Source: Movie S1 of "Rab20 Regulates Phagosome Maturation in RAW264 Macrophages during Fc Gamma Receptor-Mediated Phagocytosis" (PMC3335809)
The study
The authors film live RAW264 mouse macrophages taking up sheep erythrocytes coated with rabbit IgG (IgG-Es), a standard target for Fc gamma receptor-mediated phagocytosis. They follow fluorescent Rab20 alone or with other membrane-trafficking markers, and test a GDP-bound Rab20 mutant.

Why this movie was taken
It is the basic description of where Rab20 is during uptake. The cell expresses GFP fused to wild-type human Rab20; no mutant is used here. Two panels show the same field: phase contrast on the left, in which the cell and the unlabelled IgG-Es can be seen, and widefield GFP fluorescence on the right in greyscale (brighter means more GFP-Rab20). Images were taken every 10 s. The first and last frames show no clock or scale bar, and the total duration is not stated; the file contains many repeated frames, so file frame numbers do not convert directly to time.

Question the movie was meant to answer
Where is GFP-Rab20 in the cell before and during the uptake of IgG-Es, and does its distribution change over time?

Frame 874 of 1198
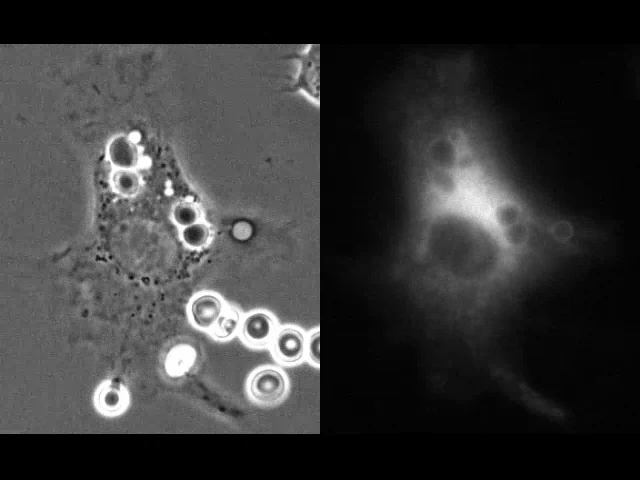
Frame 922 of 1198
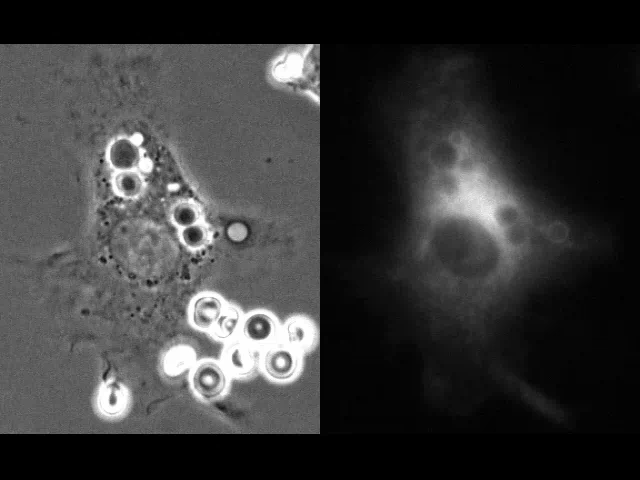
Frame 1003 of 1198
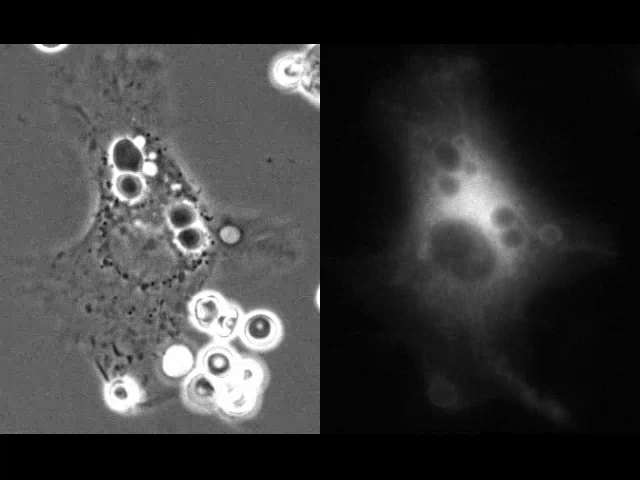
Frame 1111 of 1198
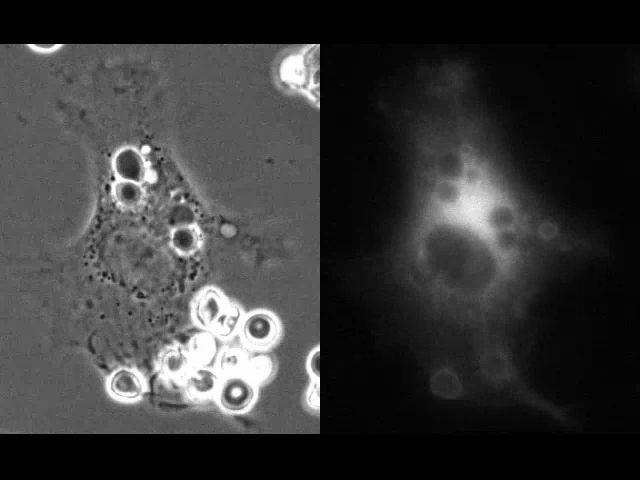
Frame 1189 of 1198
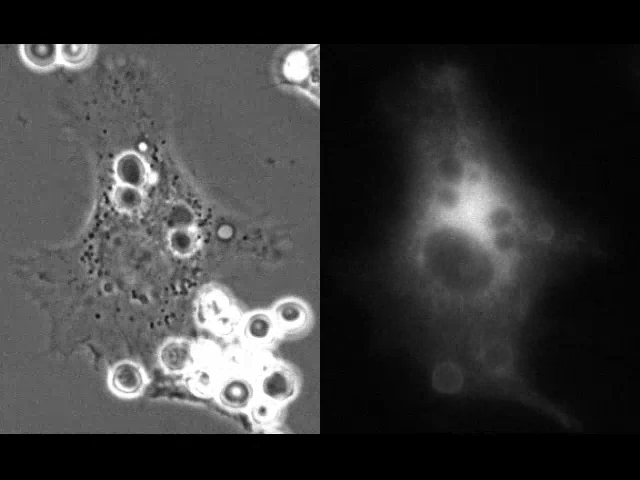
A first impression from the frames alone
One phagosome of a touching pair abruptly loses its phase-bright border while its neighbour and the end phagosomes keep theirs. Seen: at 1019 both flank phagosomes are dark with bright borders. By 1053 the inner one is a low-contrast grey disc of similar size and stays so to the end, while it remains a dark hole in GFP. So the compartment persists but its optical contrast drops. Known: much of an intact erythrocyte's phase contrast comes from concentrated haemoglobin. Inference: the inner erythrocyte lysed inside an intact phagosome. It was the first flank target covered (about 109-139), giving a delay of about 15 min at the inferred 1 s per file frame. The end phagosome wrapped over the same period had not changed, so lysis would depend on the individual compartment rather than on age alone. A local depth change remains possible.

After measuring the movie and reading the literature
Swallowed red cell seems to burst inside phagosome
Inside a living macrophage, one of two touching swallowed red blood cells loses its optical contrast within about a minute while its neighbour does not, as if it burst inside a compartment that stayed closed; a matching change is clear in a second movie and weaker in a third, but no dye for the red cell's contents was used.

The decisive tests, a dye for the red cell's contents and a z-stack, do not exist for these files. What follows is a real optical event with an inferred cause.

A macrophage that swallows antibody-coated red cells eventually digests them. In this movie one of four followed phagosomes abruptly loses contrast. The file holds 121 images at 10 s, 20 min, as in Fig. 1. Between images 100 and 105 (frames 991-1041) the bright border of the inner flank phagosome falls from 232 to 157 grey levels and its core rises from 42 to 79. The border stays low to the end; the neighbour dips and partly recovers, and the end pair keep bright borders, one slightly dimmer. The loss takes about 50 s. The dark body swells beforehand and the GFP hole grows about 24%. A focus or thickness change at the same time leaves some doubt.

Movie S4 removes most of it. One of two touching phagosomes loses its border in about 20 s (247 to 127) and its oval body becomes a uniform round disc of about twice the area, while its neighbour is unchanged. The Lamp1 and Rab20 holes persist. S2 shows a weaker example: halo 215 to 115 over four images, with a control steady only for those images. S5 shows none in three phagosomes, and S3 is ambiguous. In all, 3 of 11 hand-picked phagosomes.

I favour lysis with haemoglobin spreading through a closed phagosome (about 72%). Some results go against it: S4 shows no swelling before the loss, and its border partly returns over about three minutes (halo 182, core 41). Swelling without rupture is therefore a serious rival (about 20%).

The first reader's timing needs correcting. The target looks enclosed only by about frames 205-245, giving a delay of 13-14 min. Unequal fates at similar age fit the end pair, but in one cell only. Nothing ties the event to Rab20.

The paper pictures the outcome without remark: the Fig. 1 arrow at 20 min points at this phagosome, and Fig. 4 includes the S4 one. Fig. S2 plots only marker intensities, and the text read and searched is silent. The nearest other paper opened, PMC5586347, says that red cells are degraded in phagolysosomes but uses fixed time points. What remains new is the timing and the neighbour's independence: a tidy case of an expected process.

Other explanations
1. Osmotic swelling of the erythrocyte, or fluid entering the phagosome, without rupture; about 20%. For: S1 swelling precedes the loss; fluorescence holes grow; S4 border partly returns. Against: S4 changes from sharp oval to uniform round disc within 20 s, with no earlier swelling. Phase contrast alone cannot separate a greatly swollen cell from a lysed one.
2. Change of depth or focus; about 5%. For: S1 controls dim slightly and sharpness changes. Against: S1 inner border does not return when the neighbour partly recovers; S4 neighbour is flat through its event.
3. Content leaving the phagosome by export or rupture; about 2%. Against: the disc stays darker than the cytoplasm and the fluorescence hole remains.
4. File artefact; under 1%. Neighbours in the same images behave differently, and Fig. 1 shows the same end state.

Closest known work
Nearest opened besides the source: PMC5586347 (opened by keyword passages). Same: IgG-coated red cells in macrophage phagosomes; states that red cells are degraded in the phagolysosome; LAMP-1 on about 73% of IgG phagosomes at 15 min chase. Differs: fixed time points and markers; no timed loss of contrast in single phagosomes in the passages read.
PMC3335809 (source; opened): pictures the end state in Figs 1 and 4 without naming or measuring it.
PMC4004979, PMC5517431, PMC9163141: seen only as abstract openings in searches, not opened; respectively Rab20 delaying early phagosome maturation, p62 in erythrophagocytosis, and release of soluble phagolysosome content.
Left as new: only the timing (20-50 s), the unchanged touching neighbour, and the persisting fluorescence hole. Older non-open erythrophagocytosis work could not be searched and may contain it.

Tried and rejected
First S1 pair tracks had wrong seeds; redone and checked by overlay. S1 phase areas after image 104 and end-phagosome phase areas rejected for leaking outlines. The S1 GFP core/ring rise is not used, as controls rise too. Swelling before loss was dropped as a general feature: S1 yes, S4 no. The S2 control is not used after image 31, where it is drawn into a merging neighbour. Link to Rab20 rejected: in S5 neither of 2 phagosomes in the T19N cell nor the 1 in the non-expressing cell shows the event; one T19N halo dips to 156-177 and returns to 221-229 with its core still dark. Fig. S4 is ambiguous. S3 particle not counted. Seven searches found no timed single-phagosome haemolysis.

